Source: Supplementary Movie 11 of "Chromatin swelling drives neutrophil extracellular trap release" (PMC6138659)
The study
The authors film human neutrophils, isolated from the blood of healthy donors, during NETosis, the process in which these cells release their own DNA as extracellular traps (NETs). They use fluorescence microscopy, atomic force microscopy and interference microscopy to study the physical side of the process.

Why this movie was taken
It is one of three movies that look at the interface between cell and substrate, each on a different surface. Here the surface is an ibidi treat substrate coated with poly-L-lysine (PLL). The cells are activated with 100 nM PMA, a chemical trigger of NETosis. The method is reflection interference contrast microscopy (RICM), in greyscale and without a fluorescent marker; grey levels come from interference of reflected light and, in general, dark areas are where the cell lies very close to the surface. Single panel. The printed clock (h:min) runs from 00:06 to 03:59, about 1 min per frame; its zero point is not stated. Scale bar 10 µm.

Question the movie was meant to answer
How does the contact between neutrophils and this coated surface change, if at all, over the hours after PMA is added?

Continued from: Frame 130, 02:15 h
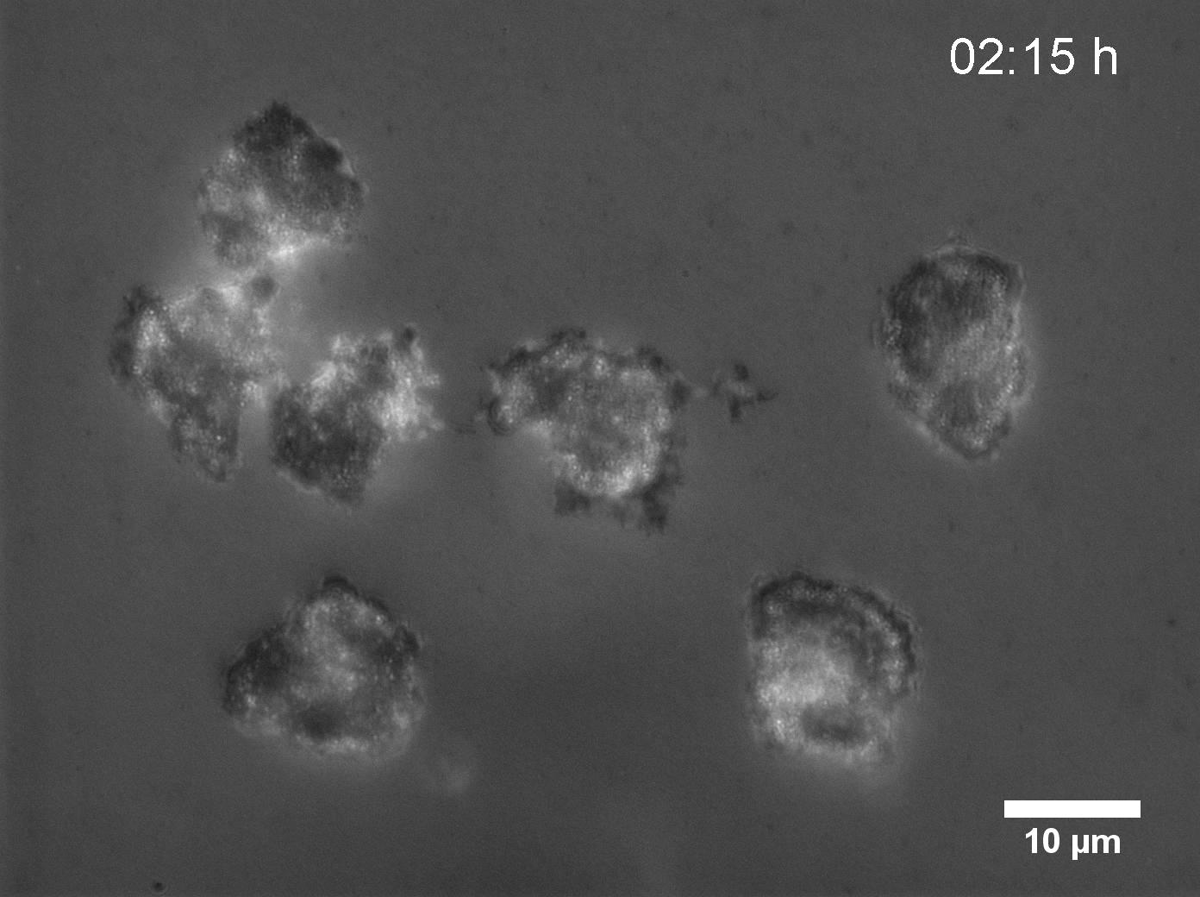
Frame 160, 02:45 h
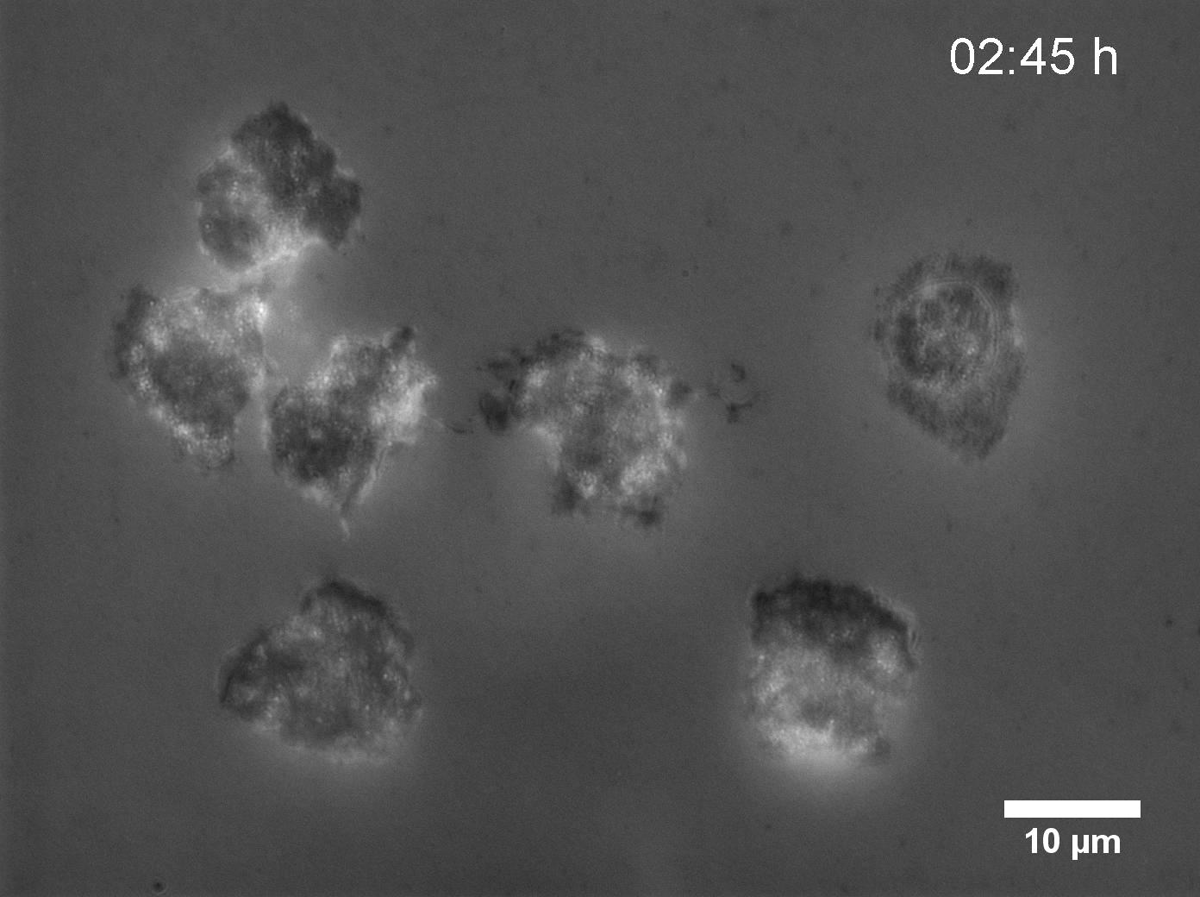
The far-right neutrophil enters a new state: its interior separates into a rounded compartment above a footprint that stays stuck. Around 02:30 its tapered end flattens, from about 02:35 curved fringes appear in its underside, and by 02:45 they form a ring about 8 µm across. The surrounding membrane becomes a flat, even grey sheet that still fills the old outline of about 11 by 15 µm. The cell body is probably rounding up as its cortex breaks down, leaving peripheral membrane pinned to the surface. A swollen nucleus pressing on the underside could also make the ring, and unlabelled RICM cannot separate the two. Membrane rupture and DNA release cannot be identified.

The other cells lag behind. The lower-right cell rebuilds a broad contact cap between about 02:30 and 02:40 as its opposite half lifts, so the cap thinning at 02:15 did not last. The central cell's smooth curved body edge is lost within ten minutes, so its rounding was temporary. Its outlying remnant shrinks to a few dark specks but stays anchored.

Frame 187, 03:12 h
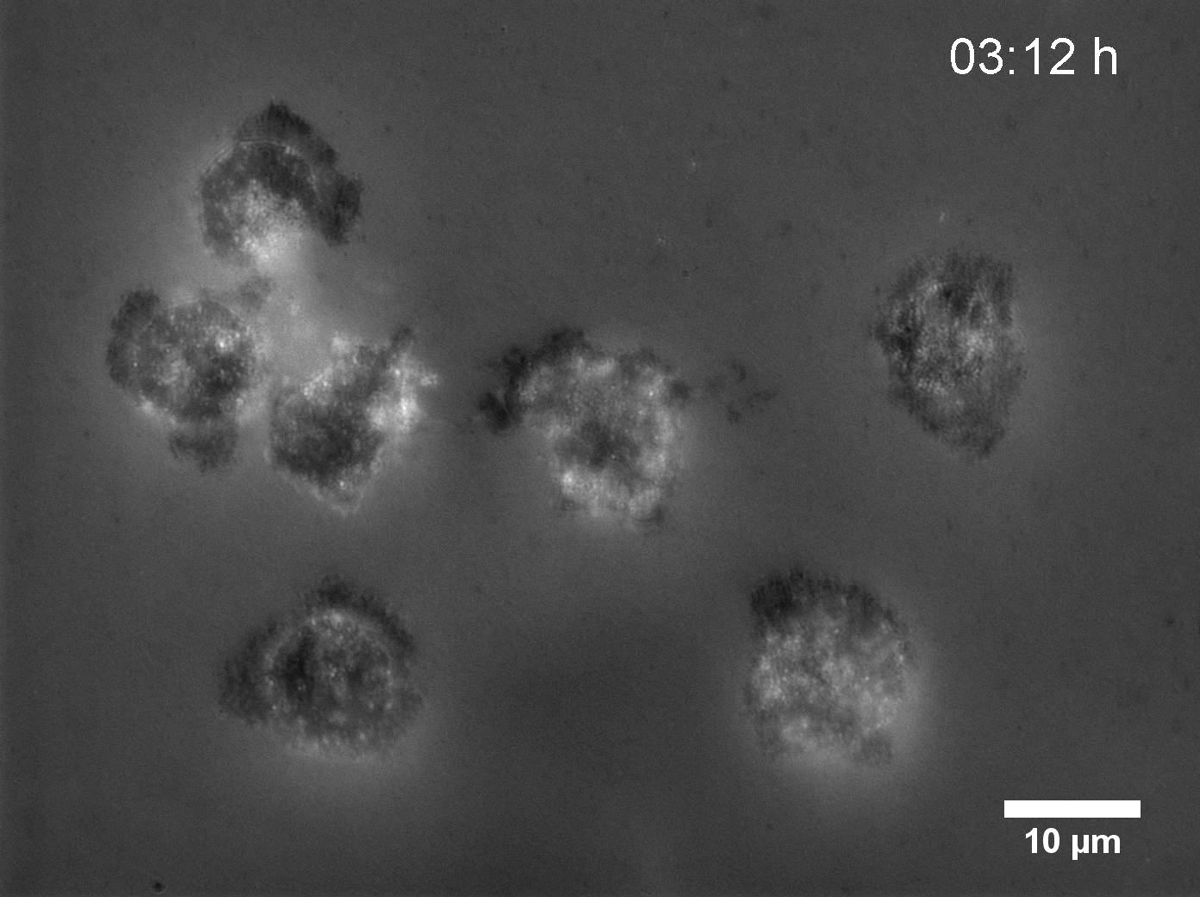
Rounding above a pinned footprint now spreads through most of the group, so what the far-right neutrophil began at 02:35 looks like a shared late stage that each cell reaches on its own schedule. The lower-left cell shows a curved rim about 10 µm across from about 03:03, the far-left cell becomes a round body with dark lobes left behind at two edges, and by 03:12 a smooth arc separates the uppermost cell's body from its dark outer skirt. The lower-right cell rounds too, its broad contact cap shrinking to a corner and thin rim. Diffuse halos brighten around these cells, as expected if their bodies stand taller above the surface. Failing cortical support and swelling chromatin probably drive this, while the abandoned margins stay stuck.

The far-right cell has moved on: its ring vanishes by about 02:54, leaving a streaky, granular underside within an unchanged outline. Its rounded compartment may have ruptured, lifted or settled; rupture would fit NETosis, but RICM cannot confirm DNA release. No footprint detaches.

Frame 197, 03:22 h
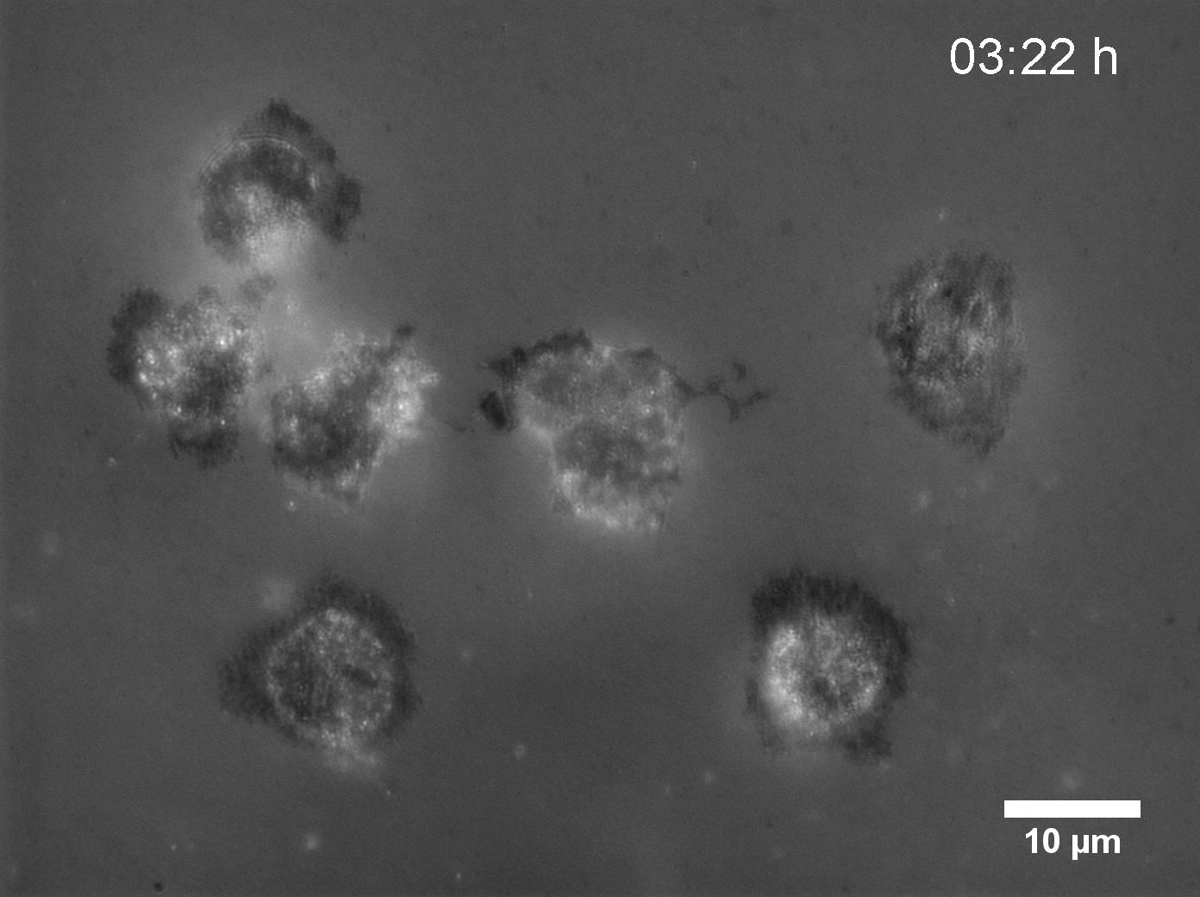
The neutrophils now pass from rounding to sudden collapse, one after another, while their footprints stay stuck. The lower-left cell goes first: between 03:15 and 03:16 its halo vanishes, its skirt darkens, and granular material bulges a few micrometres beyond the footprint as blurred particles appear in the nearby medium. Between 03:19 and 03:20 the far-left cell loses its rounded outline and fills with bright granules. The lower-right cell's mottled underside becomes a smooth ring about 10 µm across inside a ragged, pinned skirt by 03:14; the ring is intact at 03:21 and gone at 03:22, leaving a smaller, brighter granular interior and a darker, wider skirt with no halo.

Each halo probably comes from the tall body above the surface, so its loss within about a minute suggests that the body deflates or empties. Slow pressure from swollen chromatin followed by membrane rupture would fit, although sudden collapse without rupture is possible. The bulging material and particles could be granules, vesicles or DNA; RICM cannot tell. The far-right cell's ring faded without a comparable loss of halo, so rupture there remains less certain.

The central cell's remnant darkens again into a branched tether.

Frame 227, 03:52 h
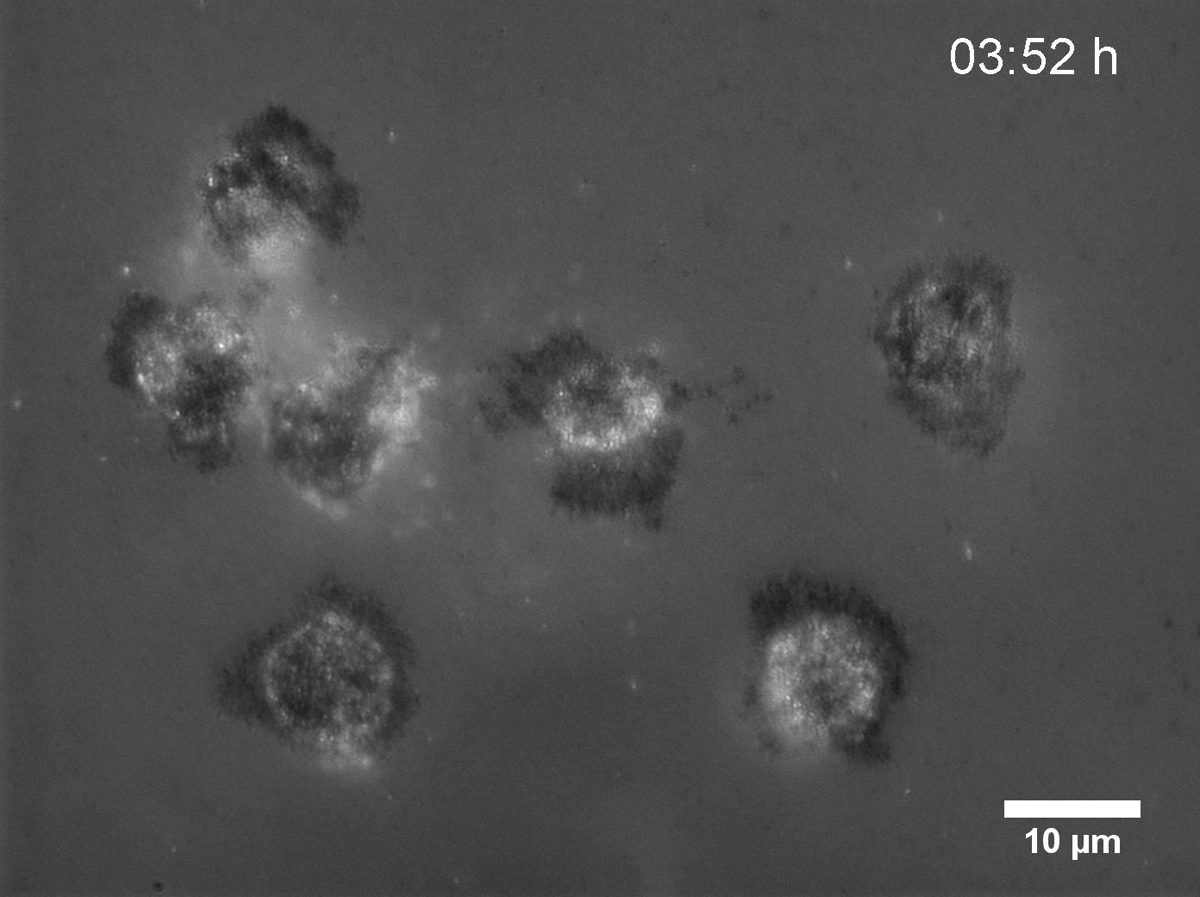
The central neutrophil, the laggard, now goes through the rounding and apparent rupture its neighbours showed earlier. Its underside first loses contrast, and its upper-left margin broadens into a dark skirt by about 03:37 as a halo brightens beside it. A smooth ring about 9–10 µm across stands out by 03:47 and is still complete at 03:51. One minute later it is replaced by a smaller, bright granular arc, the halo has almost gone and a broad dark skirt lies below. Repeating the lower-right cell's sequence, with minutes of stable rounding and then collapse within a minute, makes membrane failure after slow chromatin swelling more likely, with released pressure letting the remaining membrane settle flat. Faint blurred material appears nearby at 03:52, but RICM cannot identify it as DNA.

The uppermost cell had already collapsed less dramatically: its smooth arc fades from 03:26 and the halo beside it falls over the next few minutes. The central cell's outlying tether breaks into faint specks from about 03:30 yet stays in place, so the surface probably holds it passively. The lower and far-right cells hardly change, consistent with inert, still-attached remains: apparent rupture does not release the footprint.

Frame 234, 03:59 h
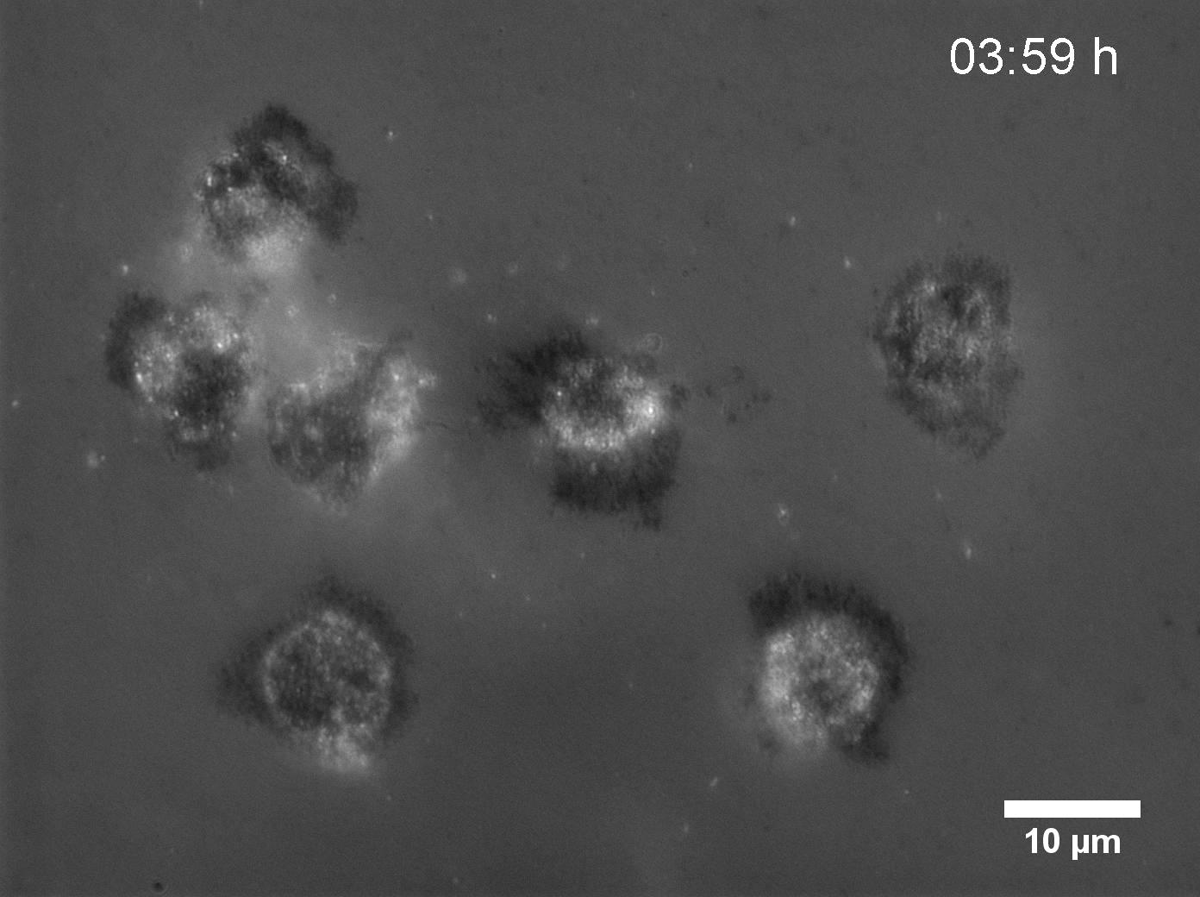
The neutrophils end the movie as flattened, granular remains that still hold the surface. The central cell is still settling after its apparent rupture: its left skirt darkens within about two minutes and stays dark, while the granular arc above keeps its place. Released membrane is probably sinking onto the surface, although clearing of out-of-focus material above it could also raise the contrast. The neutrophil between it and the far-left cell loses most of the bright rim along its lower border by about 03:56, perhaps as overlying material disperses, but it never shows the ring or sudden collapse of its neighbours, so it may not have reached that stage.

Blurred particles around the cells appear and vanish between successive minutes, so they are mostly drifting freely, perhaps as vesicles or debris. The other cells barely change, as expected once active remodelling has stopped.

Over the whole movie, contact passes from active spreading through local turnover to body rounding above pinned margins, but whole-cell adhesion is never lost. Companion recordings on uncoated plastic and glass keep their footprints too, so polylysine may add to this hold but does not explain it alone; RICM cannot show whether NETs were released.

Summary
Human neutrophils hold a surface through integrins and actin-driven spreading; polylysine can add an electrostatic grip that needs no living machinery. Early on, the cells spread: between 00:06 and 00:14 small or ringed footprints become broad ones with dark close contact on one side and a bright, probably lifted margin opposite. Until about 00:37 footprints stay nearly constant while lobes, veils and contact patches turn over inside them. From about 00:30 to 01:45 the smooth bright margins fade and edges turn ragged, probably as cortical tension or actin support falls. From about 02:35 (far-right cell) to 03:47 (central cell), several cells show rounded bodies, in four of them with rims or rings about 8–10 µm across, above pinned margins. Five cells then collapse abruptly, one after another: lower-left (03:16), far-left (03:20), lower-right (03:22), uppermost (from 03:26) and central (03:52). The halo of the raised body falls, in most within about a minute, leaving granular remains and a dark skirt; the lower-left cell also extrudes granular material. Chromatin swelling and membrane rupture, known from PMA-induced NETosis, would fit, but neither is visible directly.

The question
Contact changes strongly in form, but whole-cell adhesion is never lost. It expands by 00:14, is remodelled within stable footprints (00:37), loses its lifted margins (by 02:15), and ends mostly as flat, dark peripheral skirts around granular centres (03:59). The remains at the end cover roughly two thirds to three quarters of the area each cell occupied at 00:37 and add almost no new area, so cell bodies round up without releasing the footprint. The paper's companion RICM movies on uncoated ibidi treat plastic and on glass follow the same course, with skirts left in place, so persistence of the footprint is not peculiar to polylysine. There the first cells round earlier, within about 00:45 to 01:15 on the printed clocks; donor and preparation may differ, so a delay caused by the coating is only a possibility. The movie answers clearly for the course of contact in these seven cells, but only partly for its cause: there is no unstimulated RICM control and the clock's zero is unstated. It cannot separate integrin from polylysine adhesion, or show NET release.

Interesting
1. The end of rounding is abrupt: rings stable for several minutes are gone one minute later, together with the halo around the cell, and skirts darken. This could mark membrane rupture releasing internal pressure. Fairly sure of the timing, moderately sure of the cause; simultaneous RICM with a DNA dye and a membrane-impermeant dye would test it.

2. Lifted margins flatten an hour or more before most cells round. This could report early loss of cortical tension, before chromatin swells. Moderate confidence: substrate specks stay sharp while the margins fade, and later dips in focus do not bring them back, so defocus is unlikely; the link to tension is a guess. Live actin imaging, atomic force stiffness measurements and myosin inhibition could test it.

3. The central cell's outlying remnant stays in place for almost four hours; its close contact roughly doubles between about 01:06 and 02:10, then declines to faint specks. Persistence is clear; passive electrostatic anchoring is a guess, and a similar outlying remnant persists on uncoated glass. Integrin-blocking antibodies, raised salt, or comparison with an uncharged surface could show what holds it, and a membrane dye whether it remains connected to the cell.

